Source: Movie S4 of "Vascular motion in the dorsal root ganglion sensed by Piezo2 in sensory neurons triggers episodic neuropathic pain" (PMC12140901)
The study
The authors image the lumbar DRG of living, anaesthetised mice after spared nerve injury (SNI; two of three sciatic nerve branches tied and cut). They test how drugs and mechanical stimuli acting on blood vessels relate to sensory neuron activity and spontaneous pain behaviour.

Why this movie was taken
It is part of the test of phenylephrine (PE), an α1 adrenergic agonist and vasoconstrictor, injected intraperitoneally (i.p.). Sensory neurons express the calcium indicator GCaMP6s (green, brighter when calcium rises; slow kinetics). Single-panel widefield fluorescence view through a 4x objective; the printed label reads "SNI" for the recording before the drug and "SNI+PE (i.p.)" after it. Blood vessels generally appear dark in this setup. Recordings were typically made at 1.25 to 1.67 frames per s, with 45 min before and 45 min after the drug; how much of this the movie covers, its playback speed and its scale are not given.

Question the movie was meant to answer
Does calcium activity of DRG neurons in an SNI mouse differ before and after systemic PE, and if so in how many cells and where?

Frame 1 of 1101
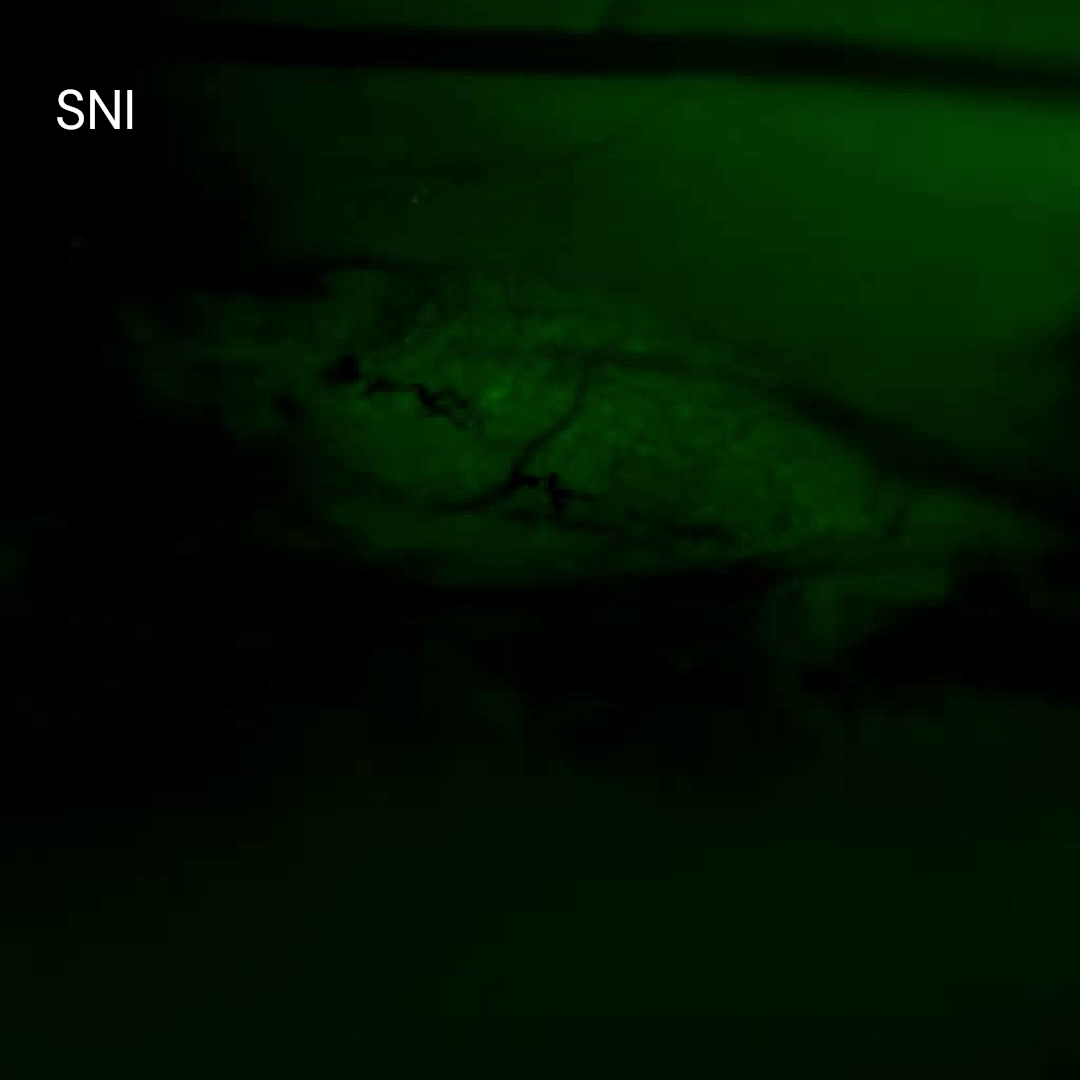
The lumbar DRG holds the cell bodies of sensory neurons whose axons run out to the hindlimb and in to the spinal cord. These somata normally stay mostly silent while spikes pass from skin to cord, but after nerve injury, other work shows, some begin to fire spontaneously, and this ectopic discharge is thought to drive spontaneous pain. Each spike burst opens voltage-gated calcium channels, so GCaMP6s reports it as a soma that brightens and fades over seconds. The ganglion is also densely vascularised, and here blood vessels cross its surface as dark branches, probably because haemoglobin absorbs the light. PE will act on α1 receptors of vascular smooth muscle, constricting arterioles and raising systemic pressure; the experiment asks whether that vascular change alters neuronal firing. PE could also act on neurons directly, since injured DRG neurons can gain adrenergic sensitivity.

At this pre-drug moment the injured ganglion looks quiet: a spindle of dim, finely mottled GCaMP6s signal, tapering toward what are probably its root and nerve. One small patch between the tortuous vessel and the crossing branch is slightly brighter, perhaps a neuron with raised calcium or simply more indicator; a single frame cannot separate these.

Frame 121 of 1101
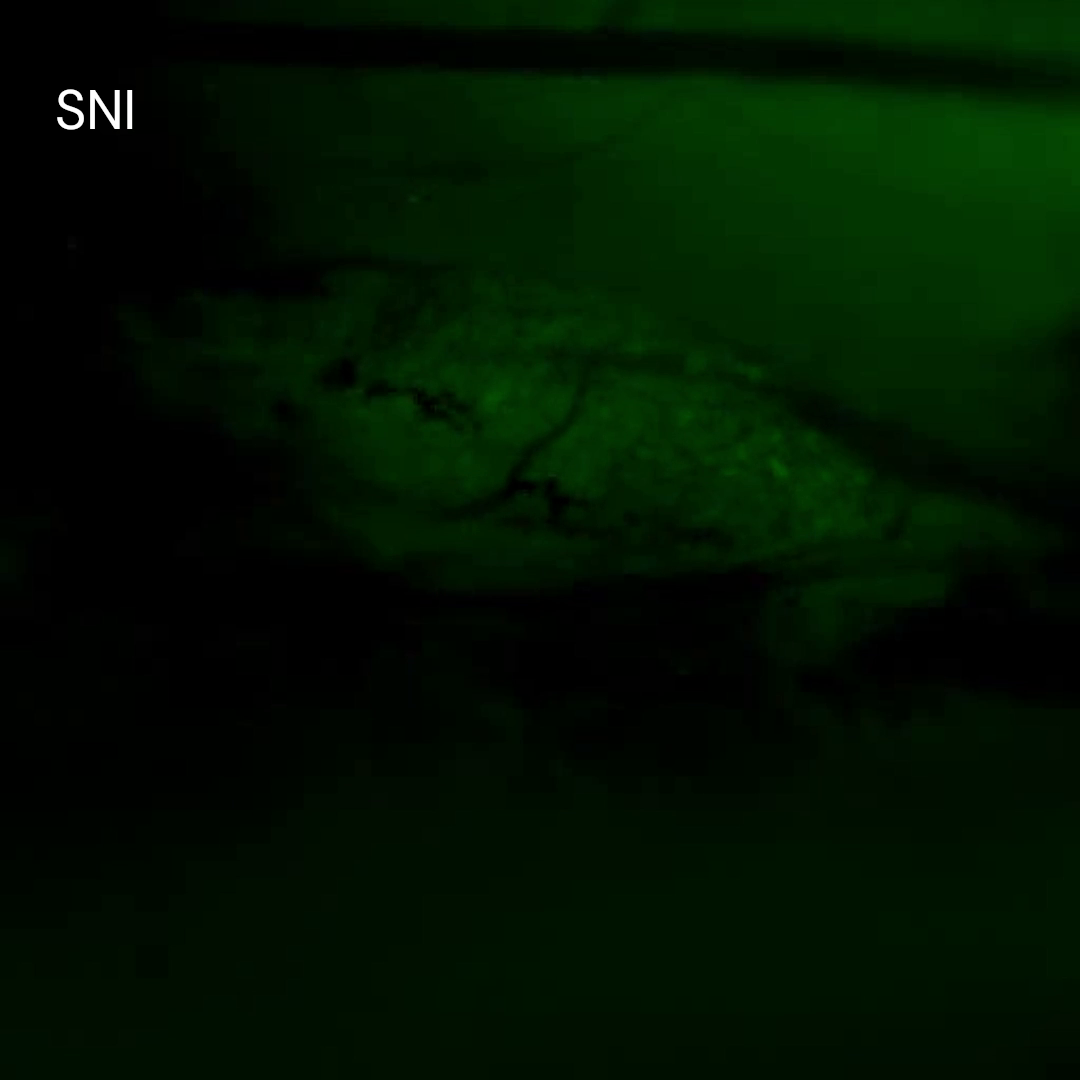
A group of neighbouring sensory neurons fires together before any drug is given, the clustered discharge that other work describes after spared nerve injury and attributes to noradrenaline from sympathetic fibres that have sprouted into the ganglion (PMC12642574). One soma near the tapering end brightens first, its two nearest neighbours follow, then one or two more. Within about 40 frames of the first cell, about 15 are lit, extending toward both the ganglion tip and its middle, with one or two beyond the dark marginal band. Some early responders are already dimming as later ones join, and by now all have nearly faded. Neurons beyond the crossing vessel stay dim, so this is a local event rather than a change in illumination or ganglion-wide excitation.

Recruitment that begins with adjacent cells and widens suggests a shared local trigger or a signal passing between cells: noradrenaline, ATP or potassium, or gap-junction coupling through satellite glia. Common axonal input is also possible. The slow fade combines calcium clearance, any continued firing and GCaMP6s decay. The brighter patch noted earlier hardly changes, so it probably reflects higher baseline signal rather than a transient.

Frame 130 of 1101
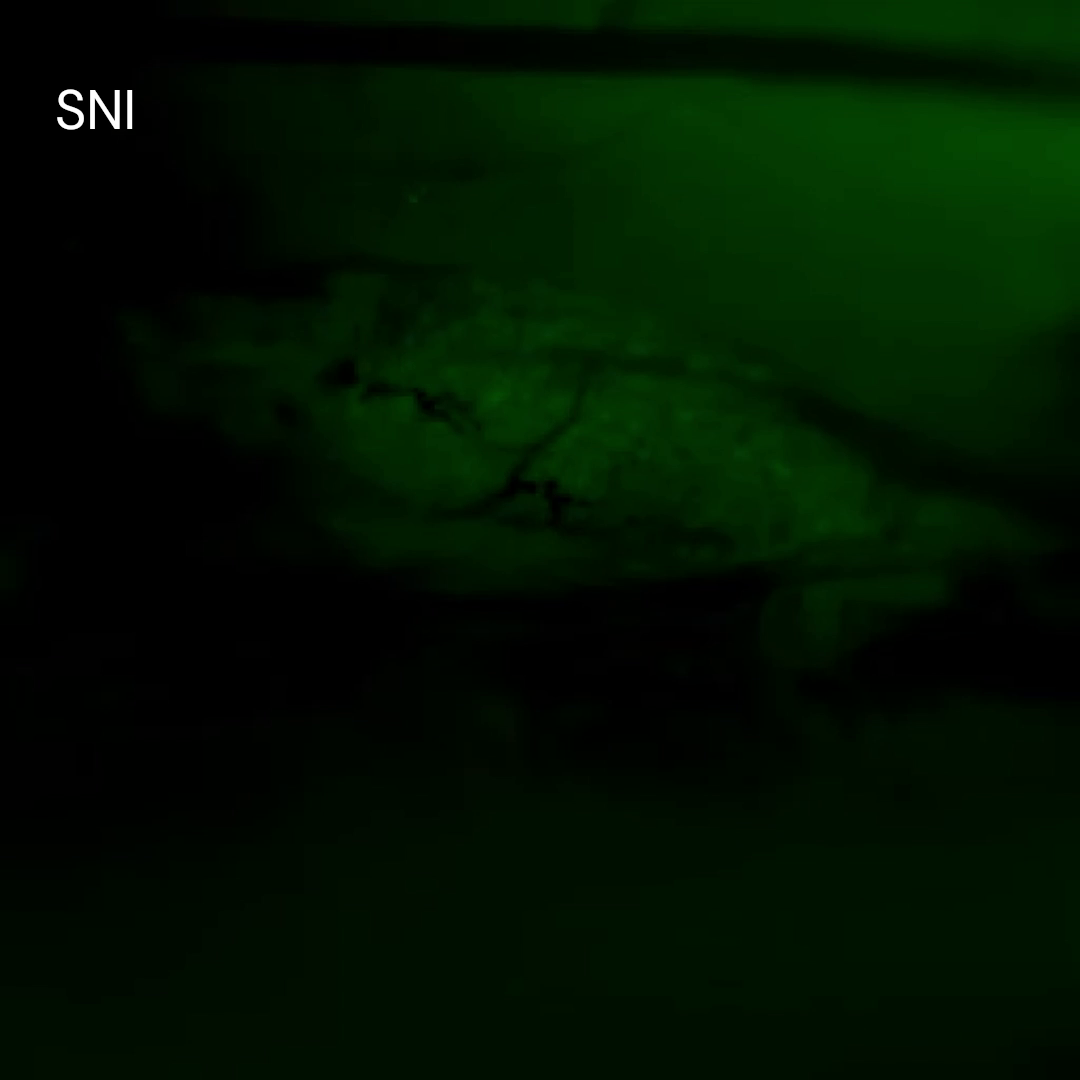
The clustered discharge is ending: the last neurons near the tapering end return towards resting calcium, and no new group takes over. The soma that was still brightest in that cluster remains only faintly above its neighbours, so this was a bounded burst rather than sustained firing. As spiking slows or stops, pumps in the plasma membrane and endoplasmic reticulum, with mitochondrial uptake, would clear the calcium, and GCaMP6s lags behind that recovery. What stopped the firing is not visible; calcium-activated potassium channels, sodium channel inactivation or loss of the shared trigger are all plausible.

Fine mottling also softens in parts of the ganglion that never fired, probably from focus or compression, so the exact residual calcium in single cells is uncertain. The surface vessels keep their course and show no clear calibre change, so at this resolution the burst ends without an obvious vascular change, still before PE.

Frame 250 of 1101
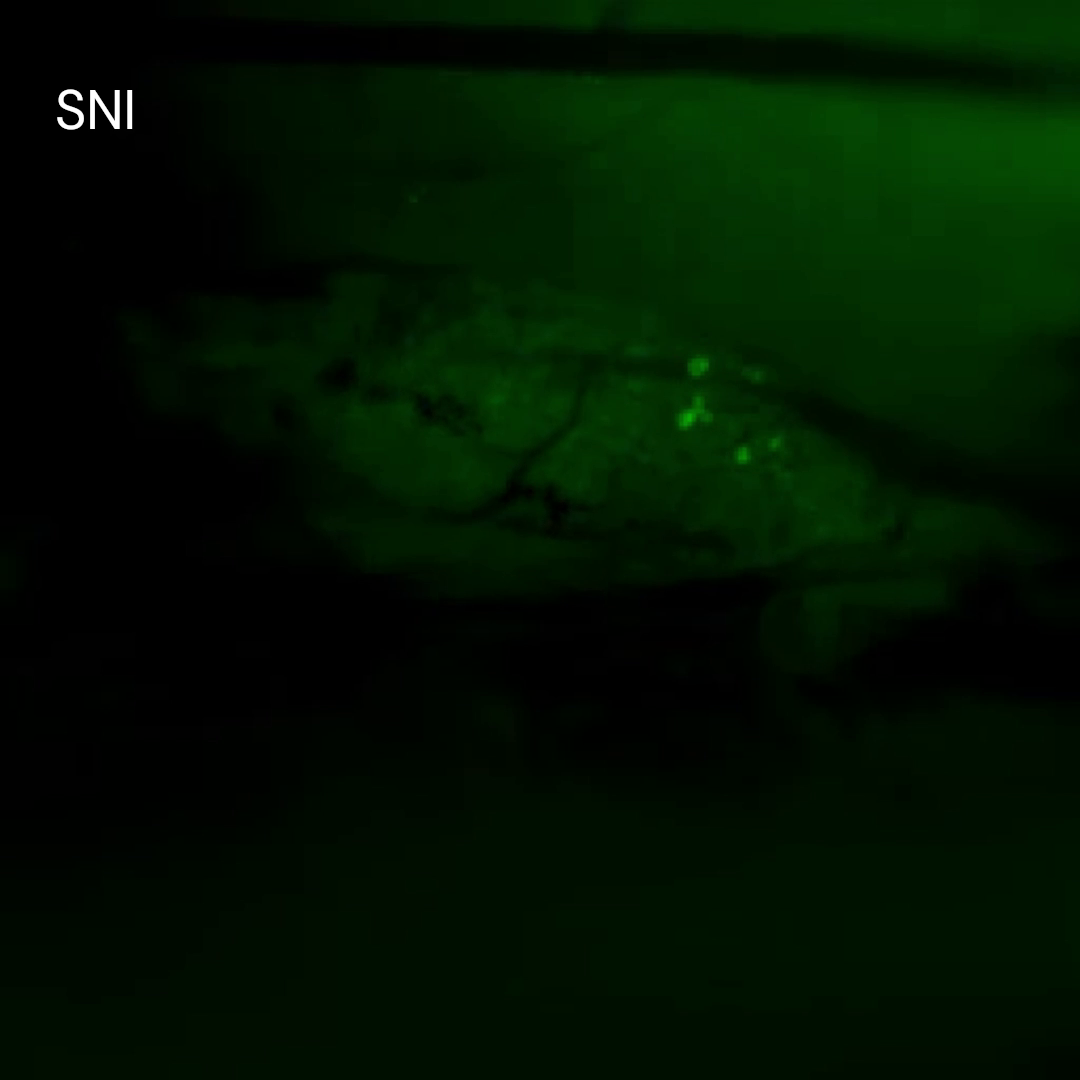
A second clustered discharge begins after a quiet interval, still before PE, so the injured ganglion is firing in recurring bursts. Neurons stay near resting calcium for most of this interval. Then about six or seven somata light up between the crossing vessel and the tapering end, two or three of them faint. The early responders hold or gain GCaMP6s signal while close neighbours join, so the burst is still recruiting.

At least three of these somata, and probably five, also fired in the first burst, while most of the other first-burst cells stay at rest. The two strongest cells just inside the marginal band reach about the same height both times. The soma just beyond the band, barely raised before, is now among the brightest, and the cell that led the first burst joins only weakly. A set of persistently excitable neurons, or a recurring local trigger, therefore fits better than chance firing, but the leader and membership change between bursts.

Active somata lie on both sides of the dark marginal band, probably a vessel, so a vascular or perivascular sympathetic influence is possible, but proximity alone doesn't show it. The tortuous surface vessel also becomes patchier around burst onset, which could mean altered blood filling or a slight tissue or focus shift.

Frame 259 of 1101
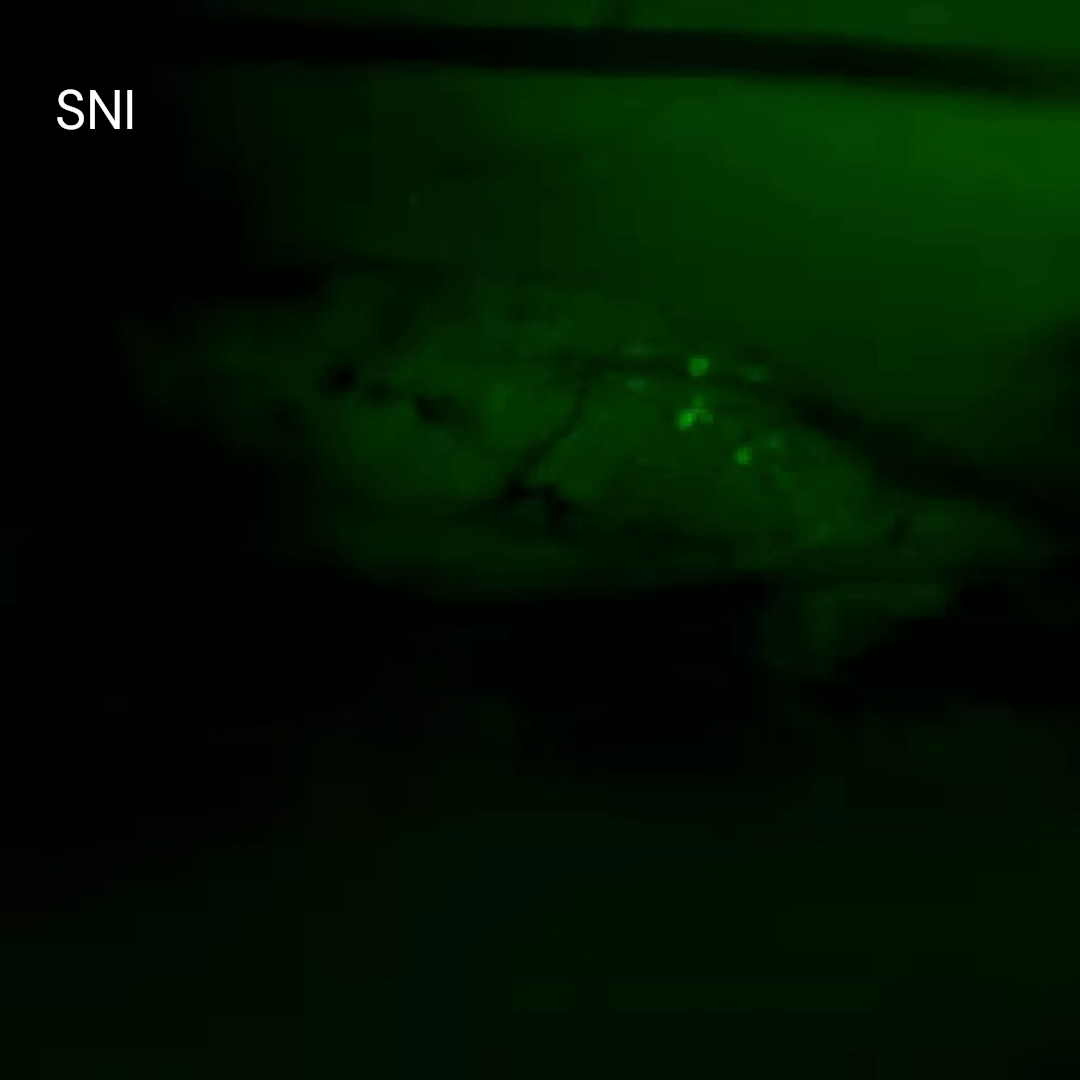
The second burst has reached a plateau: its strongest neurons hold their calcium up rather than recovering. The soma beyond the dark marginal band, the small cluster just inside it and the neuron nearer the tapering end stay clearly lit with little change. Recruitment has slowed, with at most a faint pair beside the band, toward the crossing vessel, standing out slightly more. Two weaker responders look dimmer, but they fade just as fine texture is lost across the whole picture, so their calcium may not have fallen.

A plateau probably means these neurons are still spiking, with calcium entry roughly balancing extrusion, although slow GCaMP6s decay could prolong the signal after firing slows. That the cells hold together fits a lasting shared drive or similar intrinsic excitability.

The tortuous vessel's patchiness disappears in that same abrupt step, so my earlier suggestion of altered blood filling is not supported; it is probably compression.

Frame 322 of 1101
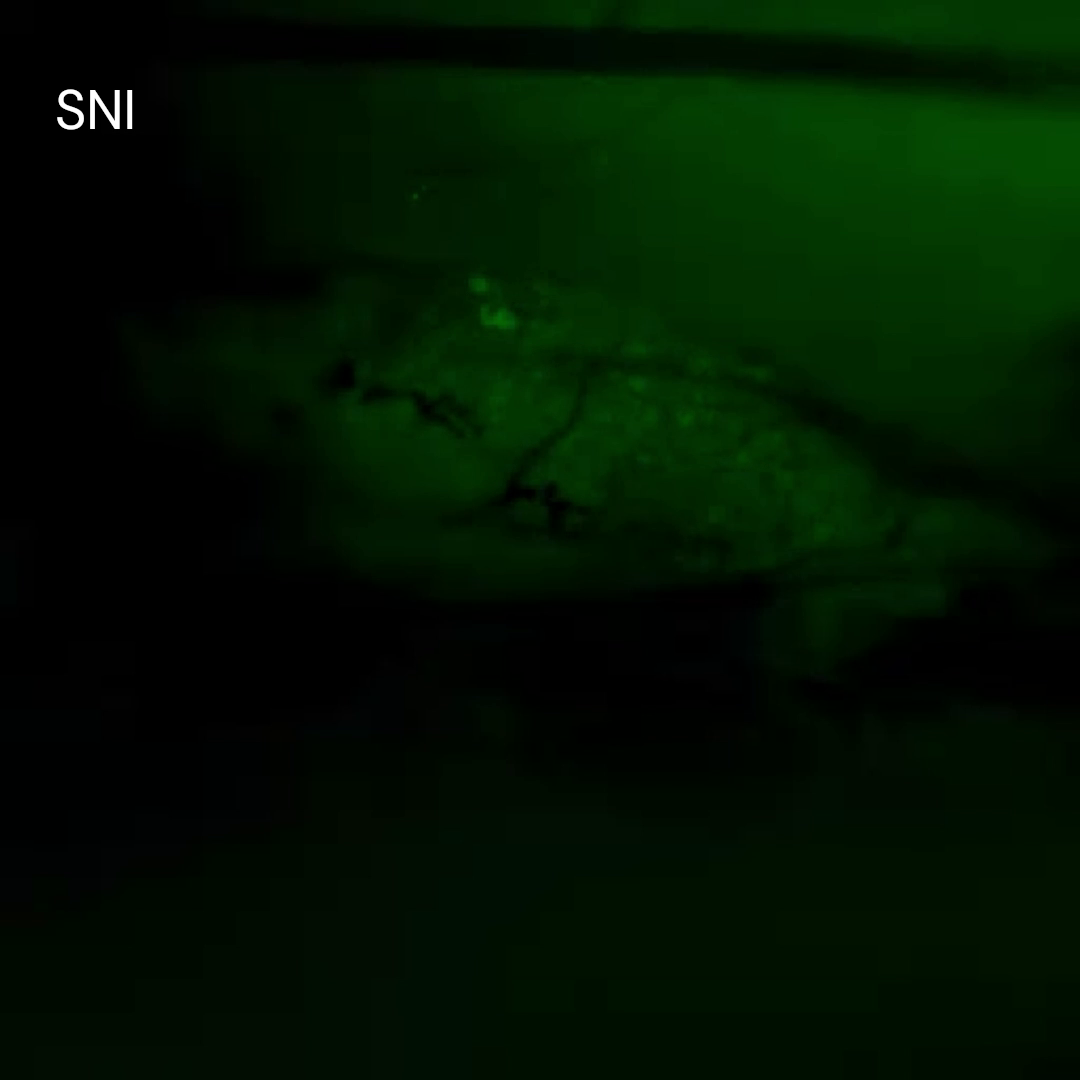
A second neighbourhood of injured sensory neurons takes over as the earlier burst winds down. The neurons on either side of the marginal band lose GCaMP6s signal gradually and roughly together, until only faint somata remain, so firing has probably slowed or stopped and calcium is being cleared. Before that recovery is complete, a new group lights at the ganglion's margin on the other side of the crossing vessel: first a faint haze, then one soma and a compact cluster of perhaps two or three, still lit now.

Clustered discharge can therefore arise in separate places, not only where neurons have already fired twice. No lit chain of neurons links the two groups, which argues against simple cell-to-cell spread and fits independent local triggers, or a common drive such as sympathetic outflow reaching them at different times. The surface vessels look darker and more sharply branched only as tissue texture sharpens too, so constriction can't be inferred.

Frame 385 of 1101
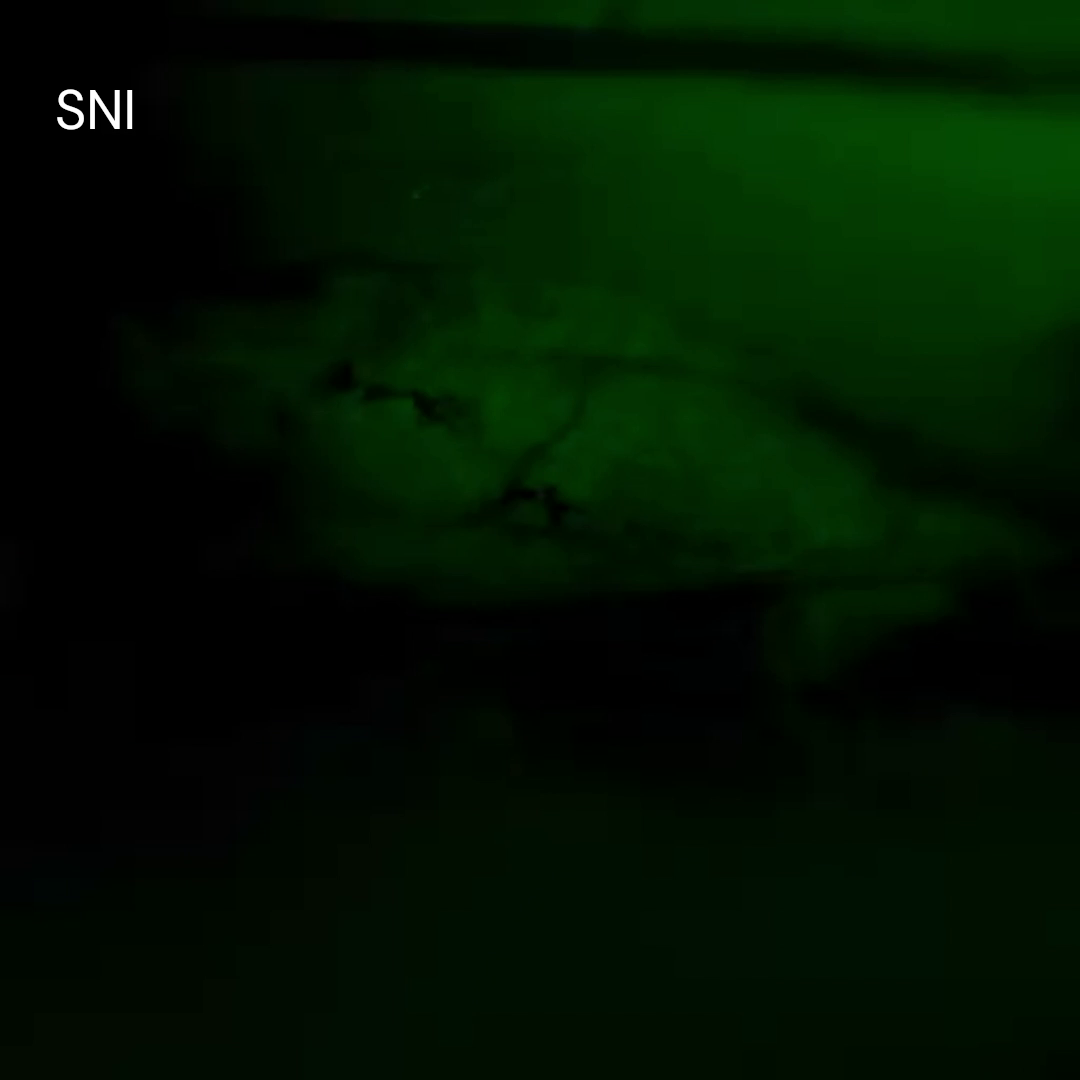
The marginal neurons finish their discharge and the injured ganglion falls back towards quiet, still before PE. The soma and its neighbouring cluster hold their GCaMP6s signal at first, then dim gradually and roughly together until only faint patches remain. Because fine tissue texture was still sharp during that decline, it reflects a real fall in calcium, probably as firing slows and extrusion outpaces entry. The shared time course fits a common drive that wanes, although cells with similar calcium handling could also recover in step after stopping separately.

While they are still lit, one other soma, between the tortuous and crossing vessels, flashes and recovers within about eight frames, far briefer than the burst transients, probably after a few spikes. It recruits no neighbours, and neither does the marginal cluster, so activity stays confined to a few cells and ends without being relayed. This further weakens the idea of simple spread through the ganglion.

The last trace of the cluster vanishes just as texture is lost everywhere, probably through compression or focus, so full return to baseline can't be confirmed. The same blurring makes the vessels softer, with no clear change in calibre.

